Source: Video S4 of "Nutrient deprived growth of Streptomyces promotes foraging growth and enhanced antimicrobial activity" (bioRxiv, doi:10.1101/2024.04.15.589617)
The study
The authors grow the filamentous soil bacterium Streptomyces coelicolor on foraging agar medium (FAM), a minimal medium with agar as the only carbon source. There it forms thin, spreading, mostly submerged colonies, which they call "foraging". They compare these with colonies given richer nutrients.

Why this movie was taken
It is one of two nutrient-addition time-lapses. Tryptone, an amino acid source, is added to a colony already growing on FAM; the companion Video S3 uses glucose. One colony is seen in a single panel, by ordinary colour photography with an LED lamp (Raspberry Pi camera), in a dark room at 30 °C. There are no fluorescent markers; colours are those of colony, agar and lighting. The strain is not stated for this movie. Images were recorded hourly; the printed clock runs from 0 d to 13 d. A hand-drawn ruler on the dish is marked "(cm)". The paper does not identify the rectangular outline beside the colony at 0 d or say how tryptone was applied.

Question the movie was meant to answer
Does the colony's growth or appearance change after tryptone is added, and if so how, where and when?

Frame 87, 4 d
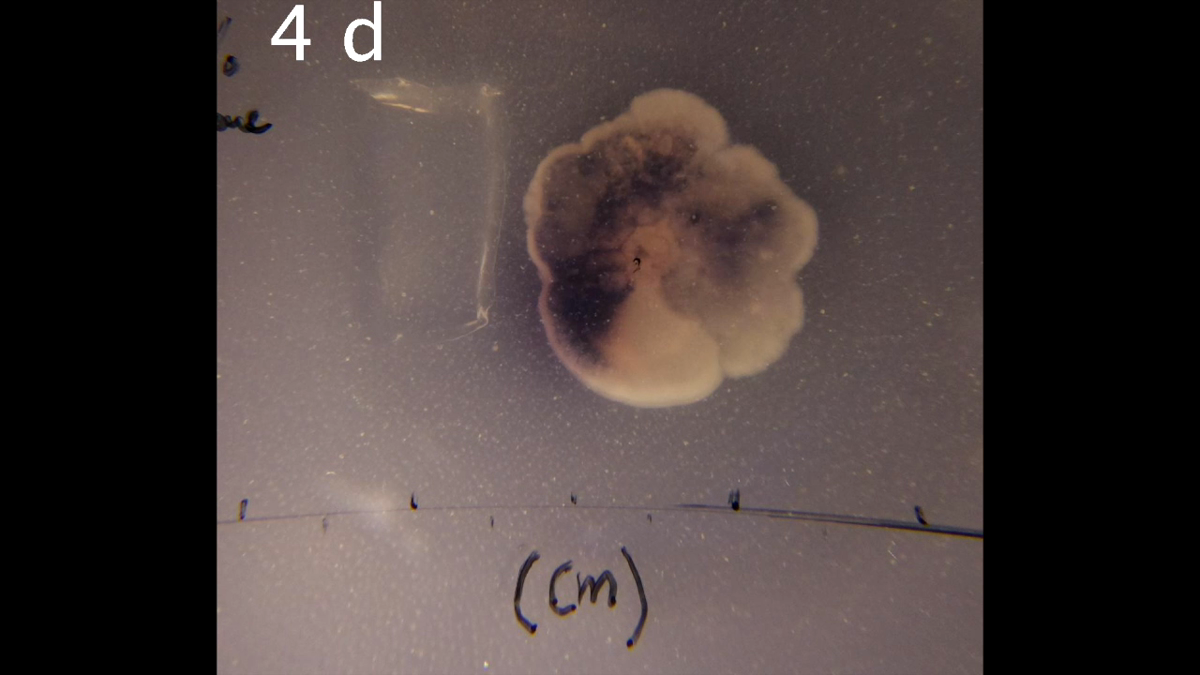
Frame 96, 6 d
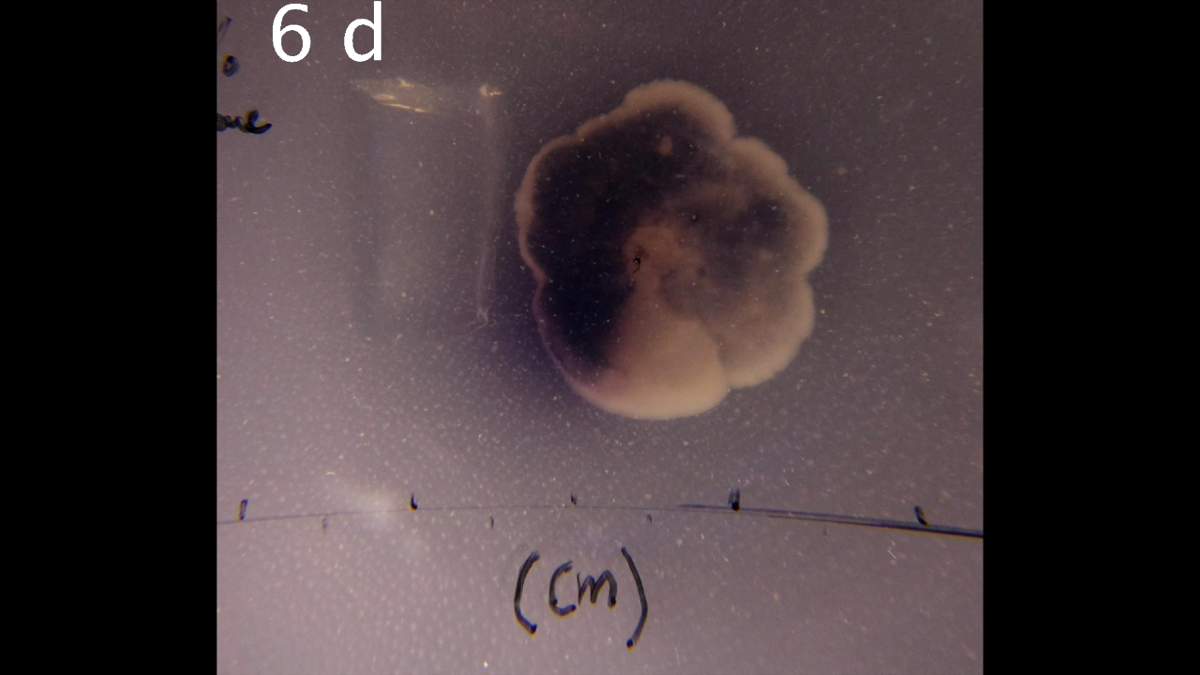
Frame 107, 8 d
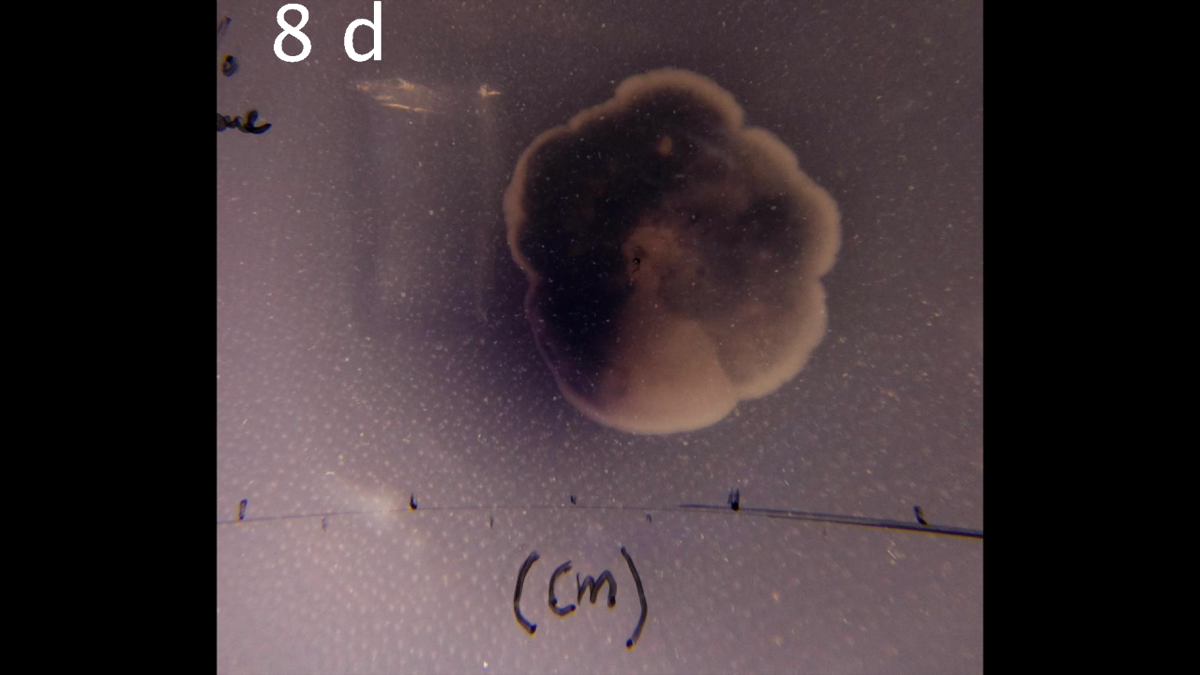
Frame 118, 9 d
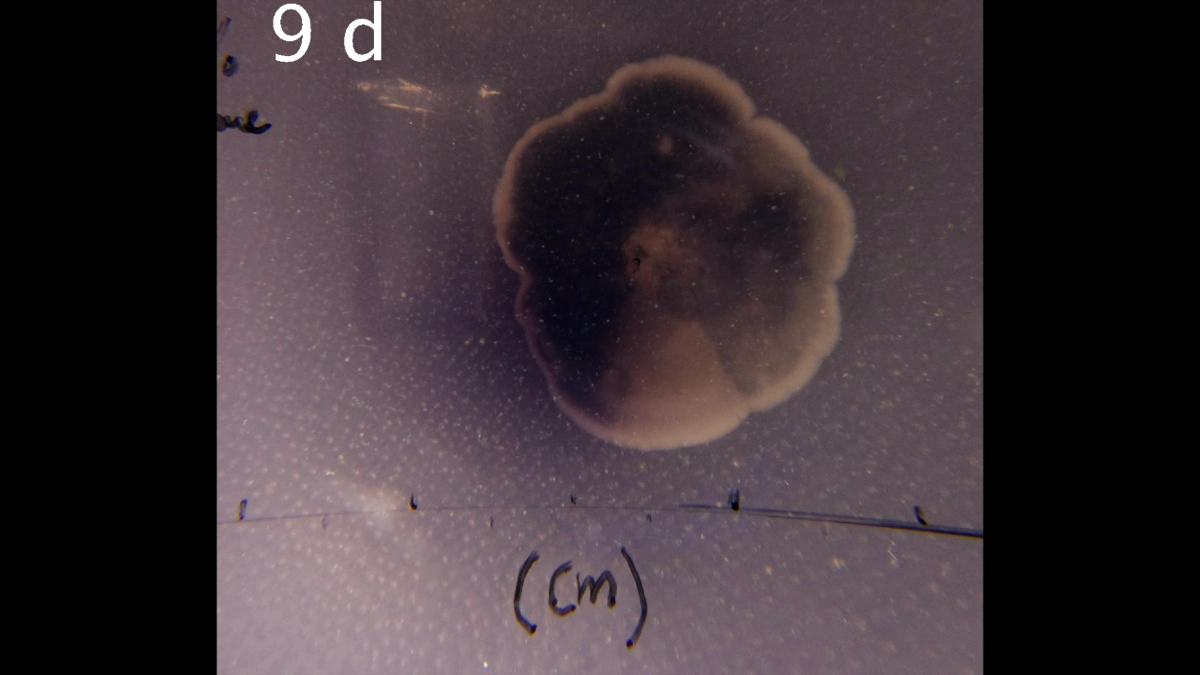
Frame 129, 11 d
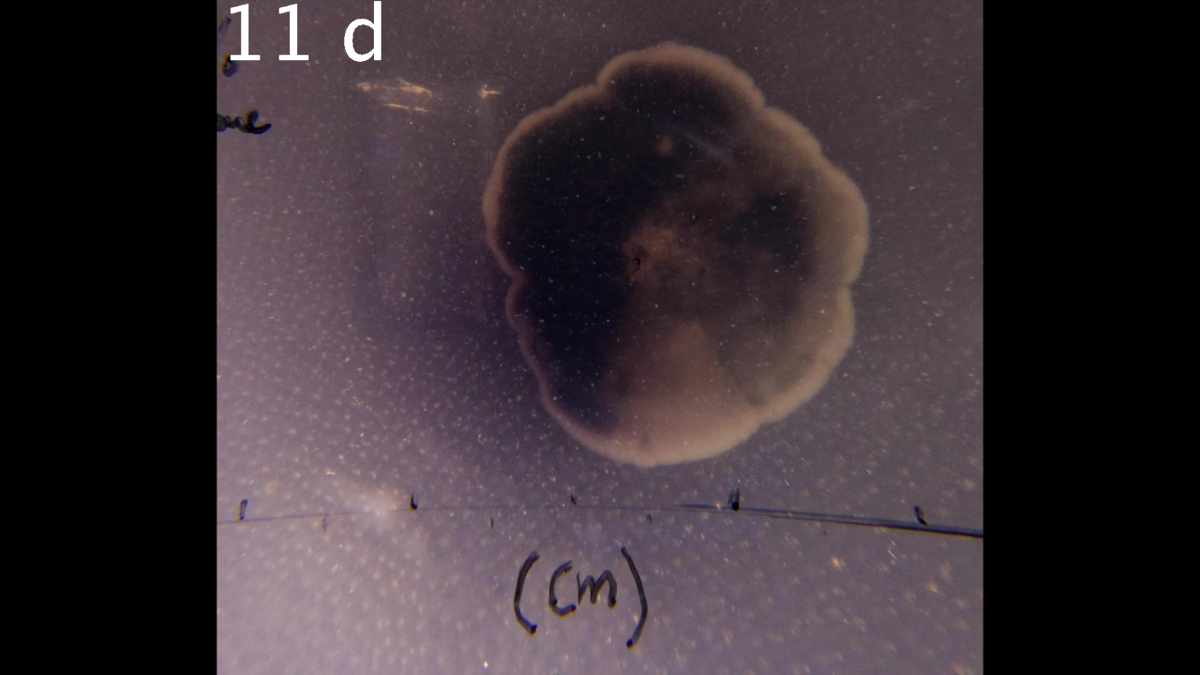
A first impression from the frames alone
Being black does not predict pigment export: one dark flank has a strong haze and its dark neighbour much less. Seen: by 5-6 d both the facing lobe and the dark half of the smooth lobe are nearly black, yet the purple haze is concentrated beside the latter. Its mycelium also looks more indigo, while the facing lobe looks browner black. The facing lobe stays dark for another week without developing a comparable halo. The earlier note explained this by an earlier start. Established: S. coelicolor actinorhodin-family compounds include cell-bound and diffusible forms, and actinorhodin is pH-sensitive, redder in acid and bluer in alkali. Inference: the lobes may differ in pigment species, export or local pH rather than in amount alone. Uneven lighting could contribute to the hue difference.

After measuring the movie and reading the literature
Both black flanks leak pigment; one starts later
Two neighbouring black parts of a bacterial colony seem to leak very different amounts of purple pigment, but after correcting for lighting both clearly have haze beside them, and most of the difference comes from one part darkening later, with a small early shortfall close to its edge left unexplained.

Tests that would settle pigment species, export or pH (HPLC, pH, plate rotation) cannot be run on this movie, and one test went against a purely timing-based account: the facing lobe is best fitted as a slightly weaker source. Everything rests on one colony.

When tryptone reaches this Streptomyces colony, the side near the nutrient block turns black and purple pigment spreads into the agar. The first reader saw strong haze beside the smooth lobe's dark half and much less beside the black facing lobe.

Early and close to the edge this is right. At frame 92, 5-14 px out, haze is 0.60-0.88 OD in 6 of 8 smooth-flank sectors and falls from 0.74 to 0.43 along the facing lobe. It is a gradient peaking at the notch. At 60-100 px the flanks overlap: at frame 107, 0.22-0.46 and 0.30-0.48. The claim that the facing lobe gains no comparable halo in a further week fails for its lower part (0.74-0.77 against 0.78-0.85 at frames 118-129), while its upper part stays near 0.5.

Two things exaggerate the contrast: agar is brighter at lower left, and the block's shiny rim fills the gap beside the facing lobe. The lobes also differ in time. The facing lobe darkens 2-9 frames later, about 0.3-1.4 d, and later readings are near the camera floor, so equal black does not show equal pigment.

I asked whether darkness, timing and diffusion suffice. With one source strength for all lobes the halo fits at R2 0.96. Fitted on the smooth flank only, the model predicts 8 of 10 facing bands within 15%, and 36 of 53 finer bands. But a facing strength of 0.85 beats equal strength in 9 of 9 settings, and haze 6-16 px from the facing lobe is only 0.65-0.78 of prediction in all 9. A facing lobe that releases nothing is worse than 0.85 in 9 of 9. So both lobes probably release pigment, the facing one later and perhaps slightly less. Lobe thickness, the pale rim, the slab or camera saturation could produce that offset. The facing core is 5-7 counts redder for a time, nearly equal by the end.

Black without haze is clearer in the glucose movie: agar beside two black sectors reads 0.06 and 0.00, against 0.4-0.6 predicted. Acid trapping of the pigment is an untested guess.

The paper reports strong pigment production and shows two stills of this colony. The nearest paper opened, PMC9815075, gives actinorhodin's pH-dependent colour. Verdict: ordinary pigment diffusion with staggered onset, plus a small unexplained near-edge shortfall.

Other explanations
(a) Facing lobe releases somewhat less pigment for its darkness (export, pigment species or bound form), about 15%. For: 0.85 strength preferred in 9 of 9 settings and near-edge shortfall in 9 of 9; upper facing lobe haze only about 0.5 late. Against: this is a modest shortfall, not 'much less'; lobe thickness, a pale rim, the slab or saturation of the core reading could give the same offset, and none was measured.
(b) Facing lobe releases nothing, and its haze all comes from the smooth lobe, about 2%. Error larger than for 0.85 in 9 of 9 settings, though in 1 of 9 it is slightly smaller than for equal strength (0.059 against 0.063).
(c) Local pH or species shift seen as hue, about 5%. For: redder by 5-7 counts at frames 107-118. Against: near floor, nearly gone at 130-140. No pH measured.
(d) Pure lighting or slab illusion, about 3%. Rejected as sole cause: lag and near-edge gradient survive per-pixel normalisation. The slab may still dilute pigment; not testable.

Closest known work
Nearest opened: PMC9815075 (passages) states that actinorhodin turns blue only under alkaline conditions, citing Bystrykh 1996; liquid culture, no lobes or agar haze.
Source preprint (passages): same movie, strong pigment production; no haze analysis.
PMC7174319 (passages): actinorhodin extracted from cells plus agar, conversion to gamma-actinorhodin mentioned; no lobe contrast.
PMC10433416 (passages): glucose-dependent actinorhodin overproduction by a cutRS mutant; no retention test.
PMC8262882 (passages): spatial redZ and bldN reporters; no agar haze. PMC11923614 (passages): colour-variant mutants within colonies; no export.
PMC177931, Bystrykh 1996: not available, not read.
Left as new: only a measured onset lag and halo profile for two lobes of one colony. Six searches found no paper on adjacent black lobes with different haze.

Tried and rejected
Cannot be run here: HPLC, pH, plate rotation, lobe thickness.
Frame-60 reference: distorted by the bright slab rim, so rims masked and frames 70 and 75 used. Production-rate and on/off sources fitted worse (R2 at most 0.84 and 0.79). Model fits in checks depend on diffusion and darkness cap; over the whole halo, strength 0.25 scored as well as 1.0 in 1 of 9 settings (0.969 against 0.966), so total R2 alone does not separate the lobes; a check was run for that reason. The haze-after-darkening lag (facing 6-8 frames, smooth 9-13) is confounded by pigment from the neighbour and is not used as proof of equal export. (3) in a check counts channels, not pixels. S3 'right mid' is invalid, since the colony grew into it. The S3 scale was estimated from figure bars. No diffusion constant is claimed.

